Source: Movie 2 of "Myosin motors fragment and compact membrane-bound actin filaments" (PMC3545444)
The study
The authors build a cell-free 'minimal actin cortex' (MAC), in which biotinylated actin filaments are coupled through Neutravidin to biotinylated lipids in a glass-supported lipid bilayer. They add synthetic bipolar filaments of rabbit skeletal muscle myosin II (myofilaments, typically 500-600 nm long) and image by TIRF microscopy how these interact with the actin.

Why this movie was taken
It uses a low-density MAC, made with few biotinylated lipids, where actin filaments lie far apart relative to myofilament length, so individual filaments can be followed. Actin is labelled with Alexa-488-phalloidin (white on black); the myofilaments (0.3 µM) are unlabelled and not visible. The assay buffer contains low, enzymatically regenerated ATP (0.1-1 µM) and an oxygen scavenger to reduce photobleaching. Single panel; clock printed at top left, 0 to 53 min. Images were acquired every 400 ms (8000 frames) and reduced to 248 frames, so about 13 s per movie frame. Scale bar 10 µm. It is not certain whether the first frame is just before or just after myofilament addition.

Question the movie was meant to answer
What, if anything, happens to individual, sparsely spaced membrane-bound actin filaments over time when myofilaments are present?

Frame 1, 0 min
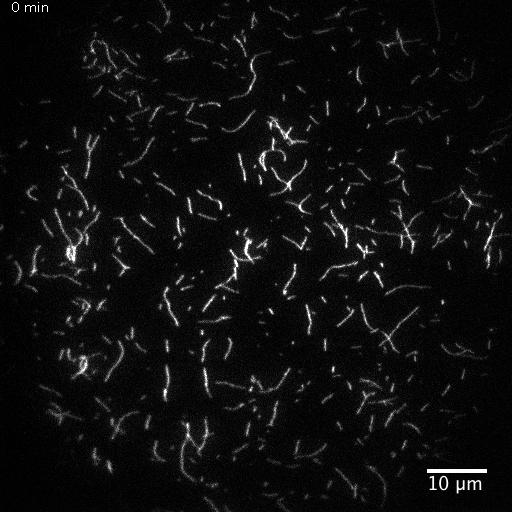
The system is a stripped-down cell cortex. Phalloidin-stabilised actin filaments lie on a fluid lipid bilayer, held by biotin–Neutravidin links whose lipid anchors can diffuse, so the membrane should resist pulling mainly by drag. Nothing here renews the actin, and phalloidin suppresses depolymerisation, so later shortening would need a cause such as mechanical breakage, light damage or detachment. The unlabelled myosin II filaments carry motor heads at both ends, which walk toward actin barbed ends. At sub-micromolar ATP each head waits long for its next nucleotide, so many probably stay bound at once, and a myofilament can grip even a single actin filament. The experiment asks whether that grip merely slides isolated filaments or also bends, breaks or gathers them.

At this point the actin is a sparse, disordered population, from submicron pieces to filaments around 10 µm long, many of them 2–6 µm. Gaps of several micrometres commonly exceed the 0.5–0.6 µm myofilament length, so a motor could seldom bridge neighbours except where filaments cross or touch, as in the brighter clusters. Most filaments are straight or gently curved, as expected for stiff actin. A few hooks and kinks could reflect landing, overlap or early myosin action; one frame cannot say which, nor whether myosin has arrived.

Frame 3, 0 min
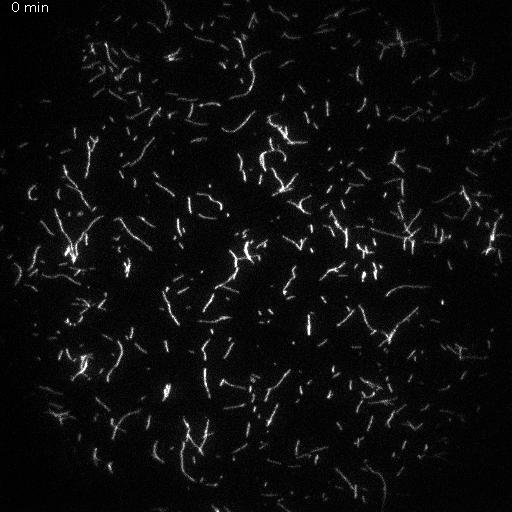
Myosin now appears to be active: within about 26 s, some isolated filaments deform, break up or compact while others barely change. The long curved strand in the lower middle, roughly 12 µm end to end, loses its central stretch and leaves two separated pieces with short fragments between them, which suggests severing. To its left, a filament of about 6.6 µm keeps its length for one step, then within about 13 s becomes a compact, much brighter body of about 3 µm. Its total actin signal stays nearly the same, so actin has folded or stacked on itself rather than depolymerised. Left of the centre, a branched group also draws together, and a straight filament near the centre shortens and brightens.

Smooth long filaments nearby persist, so the response is local and argues against uniform light damage. Probably, heads of one myofilament grip the same filament at several points and move unequally; the slower heads act as a brake, compressing the actin between them until it buckles and breaks. The buckle itself is not resolved here.

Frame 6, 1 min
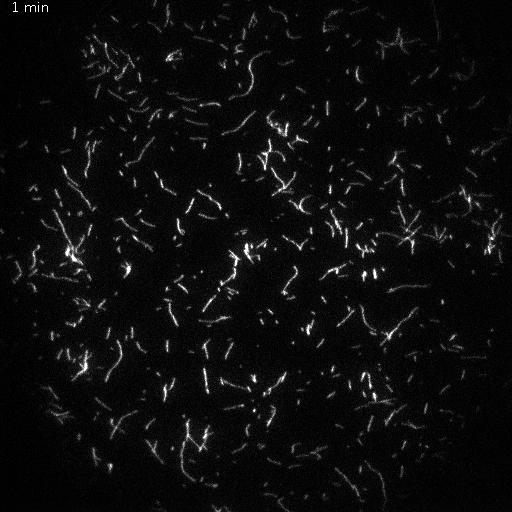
Myosin keeps bending and cutting individual actin filaments, and one sequence now resembles buckling followed by severing. Left of the central strand, an isolated, nearly straight filament folds its upper end into a hook. It then reappears shorter and straight, with small fragments beside it. Relaxation of the remnant fits release of stored bending energy once the strained segment breaks, and a gap rather than gradual end loss argues against depolymerisation. The C-shaped filament at the far left breaks into small pieces, a long straight one left of centre splits in two, and the central strand develops a break.

The compact bright body reopens into a V with two short arms, so it did hold two lengths of actin side by side. Whether the arms are still one folded filament or already two cut pieces is not clear. The shortened straight filament near the centre kinks and then becomes a ragged cluster. Several small pieces rotate or shift, as loosely anchored actin could. The long S-shaped filament near the top persists, so curvature alone is insufficient; local motor engagement probably decides which filaments break.

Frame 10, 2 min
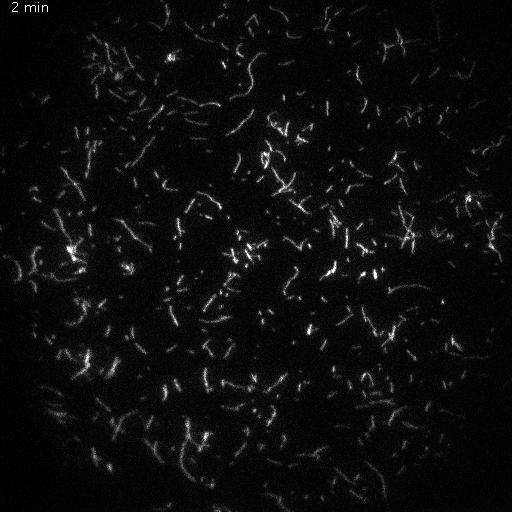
Myosin keeps working on single actin filaments, and compaction and breakage now proceed side by side. The central strand separates into upper, middle and lower pieces with gaps between them, extending the earlier break. Right of centre, a gently curved filament draws into a shorter, much brighter rod. At lower left, another keeps its length for most of the interval, then within about 13 s becomes short and thick while its total actin signal stays the same. The field dims slightly overall, so this local brightening points to actin being folded or stacked. The V left by the first compact body now parts into two short, separate pieces. That filament was therefore probably cut as well as folded, perhaps at its sharpest bend. Heads gripping two parts of one filament and pulling unequally could do both; the motors themselves remain unseen.

Left of centre, two end-to-end pieces again form one nearly continuous line. Overlap, bridging by a myofilament or annealing could explain it, so a gap alone is not proof of permanent severing. The long S-shaped filament still persists, keeping the response patchy.

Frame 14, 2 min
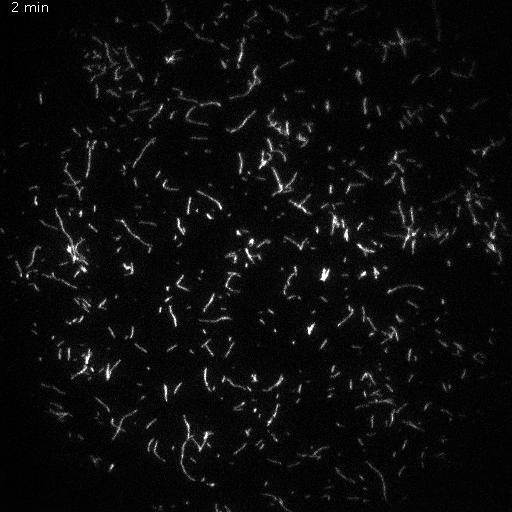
Myosin now appears to act on the long S-shaped actin filament near the top, which had survived until now. It keeps its smooth curve for roughly the first half of this interval. Its upper portion then collapses within about 13–26 s into a kinked, partly split end, while the lower tail keeps its shape. Its earlier persistence was therefore a delay, which fits occasional local motor engagement rather than intrinsic resistance. Beside it, a small hooked filament straightens into a rod; it may have been released from bending or joined by a severed piece.

Right of centre, the elongated bright filament holds at about 4 µm for most of the interval, then within about 13 s becomes a compact body of about 2.5 µm. A hold followed by sudden failure fits either force building until the actin buckles or the late arrival of another motor. At lower right, a loose piece lines up with an arm of a V-shaped group, then parts from it again as the arm fragments, so an apparent lengthening can come from pieces aligning on mobile anchors. The long arched filament just above it persists, so damage remains local, although photodamage could still contribute.

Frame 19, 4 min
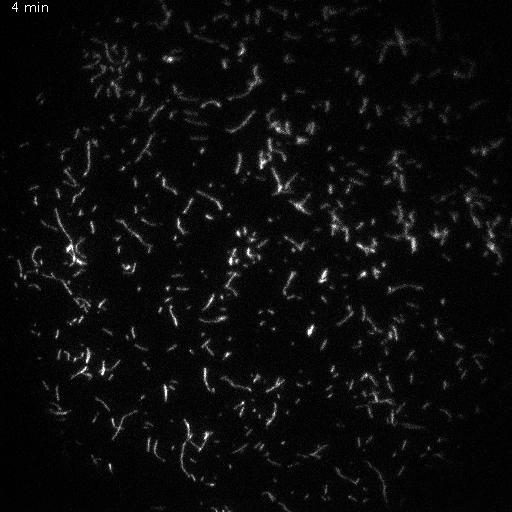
Myosin still appears to be reshaping the sparse actin, but now often by working over already short or kinked pieces. Near the top, a straight filament about 50% longer than its neighbours' fragments collapses into a short bright body. The hooked filament beside the arched one first parts from the arch, then splits at its own bend into two nearly parallel pieces, while the arch stays whole. Breakage at a sharp bend is what bending strain would produce. In the group at upper left, one longer strand breaks up, but several short strands remain there. These changes fit further compaction and severing, probably by heads pulling unequally along single filaments.

Not every change is destructive. One kinked filament right of centre straightens, and the bright body beside it opens, turns and elongates again, so some compaction remains reversible. At far left, two strands come to form one nearly continuous line, by overlap or bridging. The paired filaments at right become ragged, with one bright body forming at their crossing, but softening focus there makes thickening of the rest uncertain. The long arch right of centre remains intact, so engagement is still local.

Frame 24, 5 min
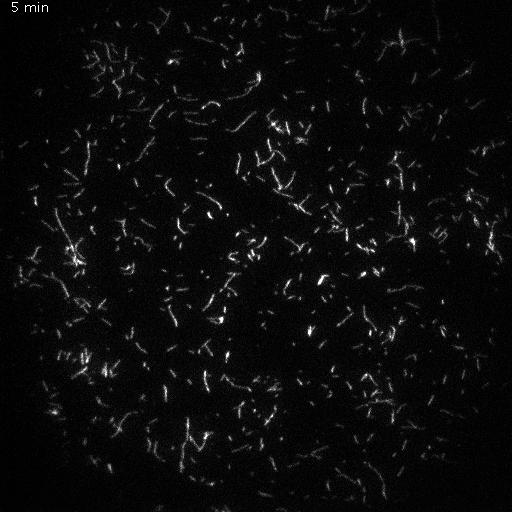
Myosin is probably still buckling and cutting single actin filaments, and one break can be followed in order. Left of centre, the long, nearly straight filament that had split and lined up again in the first two minutes becomes irregular near its middle, then parts within about 26 s close to the old gap. That place was perhaps only bridged or overlapped, or it stayed weak. Its upper piece swings into a more upright, kinked form, while the lower piece becomes wavy and fainter. Bending around a gap fits local compression and severing, probably by unequally pulling heads, better than loss from the ends.

Nearer the centre, a gently curved filament shortens slightly, then collapses within about 13 s into a compact body with a bright end, again suggesting actin gathered onto itself. Just above it, two filaments align into a nearly continuous line, probably by sliding or rotating on mobile anchors; joining is not established. The long strand in the lower middle loses its curved tail, leaving a straight remnant with the tail's fragments still in place.

Sharper focus now resolves the thickened, ragged groups at right into thin, separate filaments, so part of that earlier appearance was blur.

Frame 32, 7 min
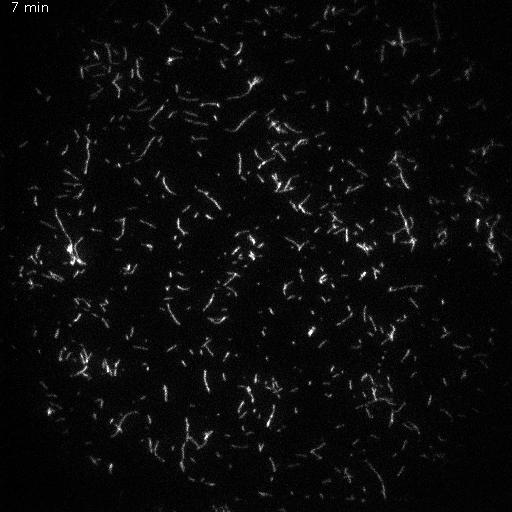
Myosin is probably still loading and collapsing single actin filaments, and several keep their length for most of the interval before giving way. At far left, just below the long strand with the bright base, a wavy filament holds its form for about a minute, then within about 26 s becomes a short, thick body near its upper-left end. A wavy filament at lower centre does the same toward its opposite end, and a smaller kinked one between them shrinks within about 13 s. Ending at one end suggests a motor gathering actin against a held point, but filament polarity is unknown. A bright knot also builds at the long strand's base while the strand keeps its length, so that actin probably comes from the adjoining cluster.

Below the centre, a compact body opens into an arc, another reversal. At lower right, one of two neighbouring curved strands becomes a small ragged patch while the other survives, again arguing against uniform light damage.

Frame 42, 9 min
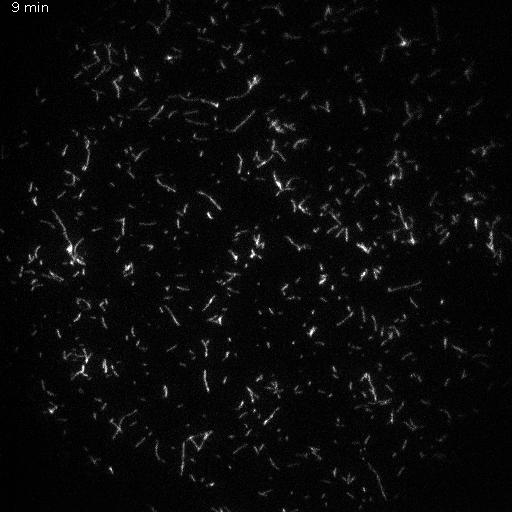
Myosin is probably still pulling and cutting single actin filaments, with compaction and dispersal running side by side. Left of centre, near the top of the field, a smooth curved filament breaks into short, splayed pieces early in the interval. Right of centre, a C-shaped strand first lengthens, then splits into fragments.

The arc below the centre, which had just opened from a compact body, folds up again over about a minute, closing into a loop and then gathering into a bright body at one end. Repeated opening and closing suggests that motors bind, pull and let go rather than locking actin permanently. Conversely, a compact body at lower right loosens into faint fragments, probably severed pieces drifting apart on mobile anchors.

Near the top right, a cross-shaped group draws into a bright centre within about 13 s, as if its arms were pulled toward their crossing point. The strand with the bright base at far left barely changes, so the response remains patchy.

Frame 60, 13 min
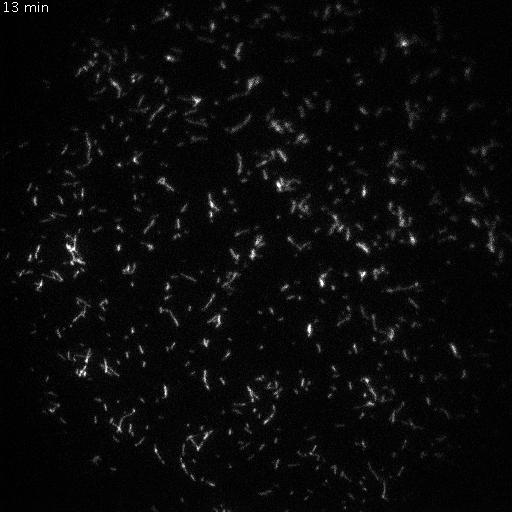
Myosin is probably still collapsing and cutting single actin filaments, and two long survivors now give way. At far left, the strand above the bright base disappears within about 40 s, early in the interval, while its base cluster persists. Near the top, a long filament with one bright end holds its length for over a minute, then shortens raggedly. Its actin gathers not at that bright end, which is left behind as a separate spot, but about 3 µm back along the filament, next to the hooked strand, where a bright body stands by 12 min. A motor gripping both there could explain the place, and total signal is largely conserved, as gathering requires.

Left of centre, a straight filament bends toward the compact piece beside it, forms an L with it, then draws up into a kinked, bright upright body, so contact may let one motor grip both. Just above it, another filament collapses quickly but partly reopens within about 80 s. At lower left of centre, the straight arm beside the V-shaped group breaks and bends until it lines up with the fragments of its lost tail, forming a beaded arc. Focus softens toward the upper right, so apparent thickening there is unreliable.

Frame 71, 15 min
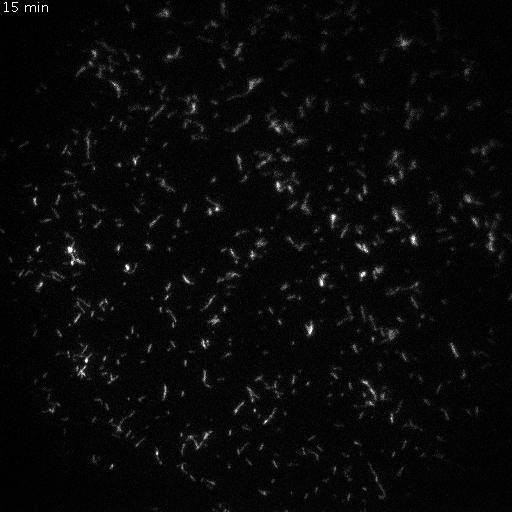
Myosin is probably still buckling and severing single actin filaments, and one buckle is now partly resolved. Right of centre, a branched-looking strand stretches into a wavy filament with a looped lower end, then a U. Within about 13 s it gives way to a compact bright body and separate short pieces, and the body persists. Bending before breaking and condensing fits compression between unequally pulling heads, although the motors remain unseen.

Just left of the centre, a kinked filament straightens into a bright rod over about 40 s, then folds abruptly into a small V that later fades into short pieces. The straightening suggests that motors can also put actin under tension, or briefly release it.

At lower left, the beaded arc beside the V-shaped group separates into pieces, supporting the earlier reading that it was strained and partly cut. The far-left cluster loses arms and tightens into bright spots. A smooth straight filament above the centre survives, so engagement remains selective.

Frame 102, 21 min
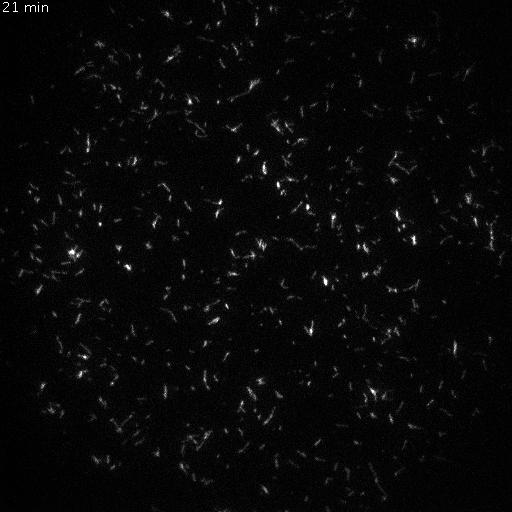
Myosin is probably still folding and cutting single actin filaments, and the compact products increasingly last. Just above the centre, thin crossing strands seen at 18 min give way to one bright rod by 19 min. The rod stays near 3 µm for over a minute and a half, then drops to about 2.3 µm by 21 min, roughly two-thirds of its first length. To its left, an upright filament collapses between 16 and 17 min and stays short. The smooth straight filament above it, a survivor in the last note, shortens, kinks and becomes a small V, so it too was only delayed. At left of centre, a bright curved piece breaks into fragments within about a minute.

One filament does the opposite: the shallow V right of centre unfolds into a longer wavy strand, by release, stretching or alignment with a neighbouring fragment. The far-left cluster tightens around one bright spot with short arms, as if actin were drawn inward. Restored focus from 18 min resolves thick patches at upper right into thin, kinked strands, whereas the bright bodies remain compact, supporting real condensation.

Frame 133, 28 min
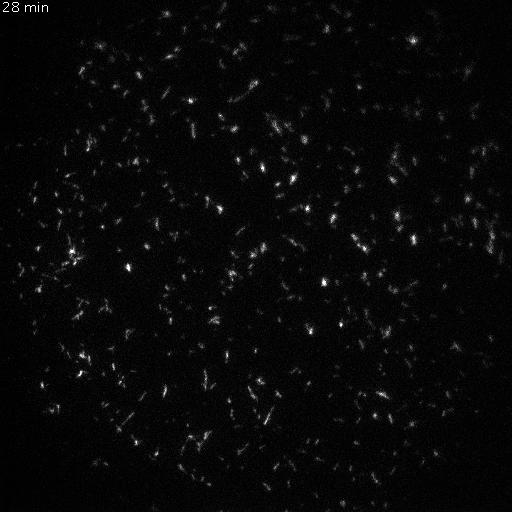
Myosin is probably still pulling, releasing and cutting actin, and one small filament shows a full cycle. Below the centre, a compact body opens into a V by 24 min, lies almost straight at 26 min, then is a short, bright body again by 27 min. Re-extension means that folded actin had not been destroyed; a motor probably let go, stiffness straightened the filament, and a motor gripped it again.

Not everything recovers. The wavy strand right of centre loses its fainter left portion by 24 min and stays at roughly half length, as if severed or parted from an aligned fragment. The long filament near the lower right edge survives to 25 min, then is reduced to a short remnant. Several bright bodies barely change, so some condensed states are stable.

The far-left cluster again extends arms, so its tightening was not final. Softer focus from 27 min, especially at upper right, makes thickening there unreliable, and dimming could hide small fragments.

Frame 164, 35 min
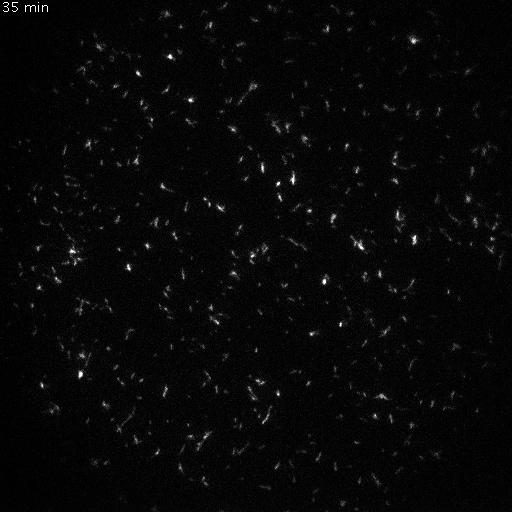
Myosin is probably still folding and gathering single actin filaments, but more slowly, as most of the actin is now in short pieces or stable compact bodies. Right of centre, two bright pieces lying end to end form one straight rod by about 31 min, which kinks and splays by 33 min, then draws into a bright body with short arms by 35 min. Alignment before crumpling fits a motor bridging or stretching the pieces first and then compressing them; real joining is not shown. Above and left of centre, an upright filament lasts into 33 min, then curls into a short, faint hook. These late collapses show that some motors still work.

Several bright bodies hardly change. The strand halved by 24 min, now a thin filament beside the centre, stays nearly straight throughout. Fewer long targets could explain the slower pace, as could loss of active motors; the movie cannot separate these. Sharper focus from 31 min again resolves the right-hand patches into thin filaments, so their apparent thickening was blur.

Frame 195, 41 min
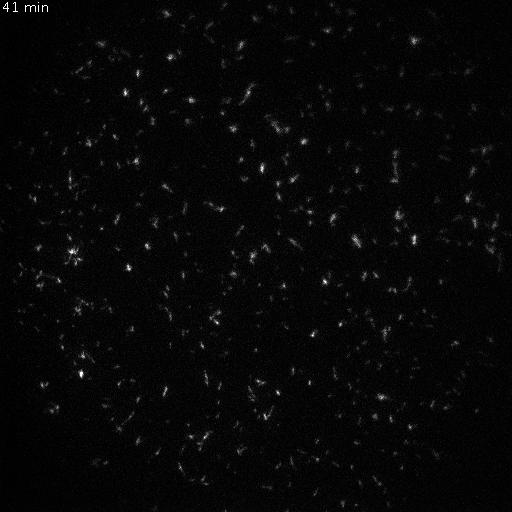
Myosin is probably still remodelling the remaining actin, but turnover is slow: most bright bodies keep their place and shape, and much of this interval is reorientation rather than new breakage. Right of centre, a hooked filament with a sideways tail curls into a C by 38 min, then by 40 min stands upright, reaching the compact body below it, and stays there. A motor probably swung its free end on mobile anchors, perhaps bridging it to that body; severing and replacement by a neighbour is less likely but possible.

The strand that had just crumpled loses its last arm by 36 min and stays compact, so its collapse has completed. The thin straight filament near the centre, a long survivor, is still about 4 µm at 38 min and shortens gradually to about 3 µm by 41 min. This slow loss differs from the usual abrupt collapse, and dimming may exaggerate it. Actin dims and focus softens toward the end, so faint fragments may be lost from view rather than from the membrane.

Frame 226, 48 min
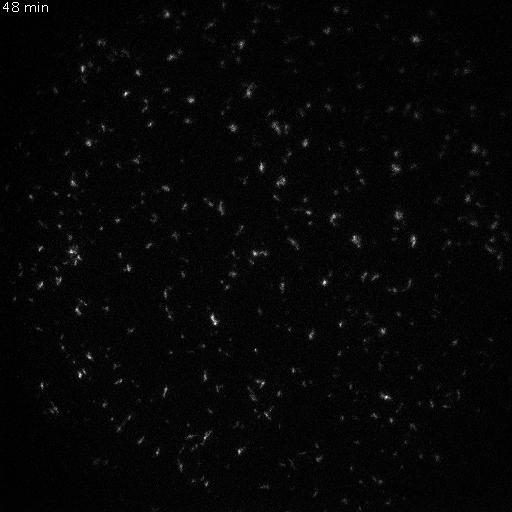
Myosin is probably still condensing the last extended actin, so activity has slowed but not stopped. The upright filament right of centre keeps its length until about 43 min. It then shortens while the compact body at its foot moves about 2 µm up toward it, and by 45 min the two are one compact body holding about the same total signal. Actin is therefore drawn together from both sides, as expected if a motor bridges a filament to its neighbour and both slide on mobile anchors. The ragged V below and left of centre folds into a hook by 45 min, then into a bright short rod that lasts to 48 min.

Left of centre, a straight filament holds until 46 min; its right end then swings upright and a gap opens at the bend, consistent with buckling and severing.

Near the centre, two neighbouring pieces align into one rod by 45–46 min, which then rotates. A motor may bridge them, but fusion is not shown. Many older bodies barely change. Continued dimming makes loss of faint fragments uncertain.

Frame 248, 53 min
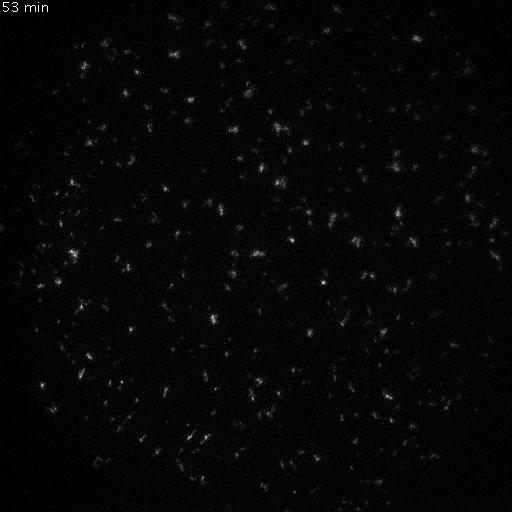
Myosin is probably still working over the last extended actin, and the system ends as scattered fragments and compact bodies rather than one contracted network. Left of centre, the filament that bent at 46 min keeps its gap: its left piece condenses into a spot by about 50 min while the upright piece persists, strengthening the severing interpretation. Below it, the upper piece of a wavy strand draws down about 2 µm onto the rest by 49 min, making a bright end that later dims. Right of centre, the thin slanted filament that had survived so long shrinks from about 2.6 to about 1 µm and ends as a bright spot, and a shallow arc ends as two separate pieces. The far-left cluster draws in its arms again by 50 min.

Many older bodies barely change, and a thin straight filament at lower left survives. Overall, sparse filaments bend, shorten, compact and break individually, and near neighbours sometimes merge, without large-scale gathering, as expected if single myofilaments act on one or two filaments at a time. The motors stay unseen, and without a myosin-free comparison here, some photodamage remains possible; dimming may hide faint fragments.

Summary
Actin filaments lie on a fluid bilayer, held by biotin–Neutravidin anchors that can diffuse, while unseen myosin II myofilaments supply force. At low ATP, heads probably stay bound for long periods; on a similar membrane-bound actin network, falling ATP lengthened myofilament dwell times (PMC7175421). Several heads gripping one filament and pulling unequally would compress the actin between them. At 0 min the actin is mostly separate, straight or gently curved filaments, some around 10 µm long. Within the first minute some break or shorten and brighten; one halves from about 6.7 to 3 µm with its total signal kept. By 2 min fragments and bright compact bodies are common. Single sequences show bending before breakage (1, 5 and 15 min), and a few show actin gathering toward one end (7 and 8 min). Long survivors yield one by one: mean piece length falls from about 2.4 µm to 1.2 µm by 28 min, and pieces over 5 µm from about 40 to fewer than 10. Change then slows but continues to the end. At 53 min scattered spots and fragments remain, without a field-wide contracted network. Phalloidin suppresses depolymerisation and nothing visibly replenishes the actin, so the losses accumulate.

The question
Individual filaments bend, break into pieces and shorten into compact bodies, largely where they lie. The movie answers what happens clearly: 0 versus 2 min shows rapid onset, the first 15 min hold the best single-filament sequences, and 28 and 53 min show the end state. It answers the cause only partly. The myofilaments are invisible and there is no myosin-free comparison, so unequal pulling by heads is inferred. Buckling before breakage, local brightening with conserved signal, and intact neighbours favour motor action over simple end loss or uniform light damage. In another movie of the study, an actin filament keeps its length until a labelled myofilament appears at its end; the myofilament then moves along it while the end retreats and actin brightens beneath the motor. Photodamage may still contribute here. Progressive dimming and changing focus make late fragment loss and thickness uncertain.

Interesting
1. Some compact bodies reopen. One below the centre opens, lies nearly straight, then compacts again between about 24 and 27 min. Motors may release folded, intact actin. But the first compact body, at about 1 min, opened into a V whose arms then parted, so reopening can also reveal a cut. I am fairly confident of the shape change, less of the cause. Label the myosin and ask whether reopening follows its departure, and vary ATP.

2. Long filaments often wait minutes, then collapse within 13–26 s. Waiting could reflect rare motor binding or slow build-up of force. The delay is clear; its cause is not. Measure waiting time against motor arrival, myofilament concentration and filament length, using the original 400 ms frames and a myosin-free control.

3. The place where actin gathers varies. Some filaments gather toward one end (7 and 8 min), one gathered about 3 µm inward from its bright end beside a neighbour (12 min), and one merged with a compact body that moved toward it (43–45 min). A myofilament might walk to the barbed end and draw actin with it, or bridge two filaments on mobile anchors. I am confident of the places, unsure of polarity. Mark barbed ends, label myosin and anchors, and vary anchor density.

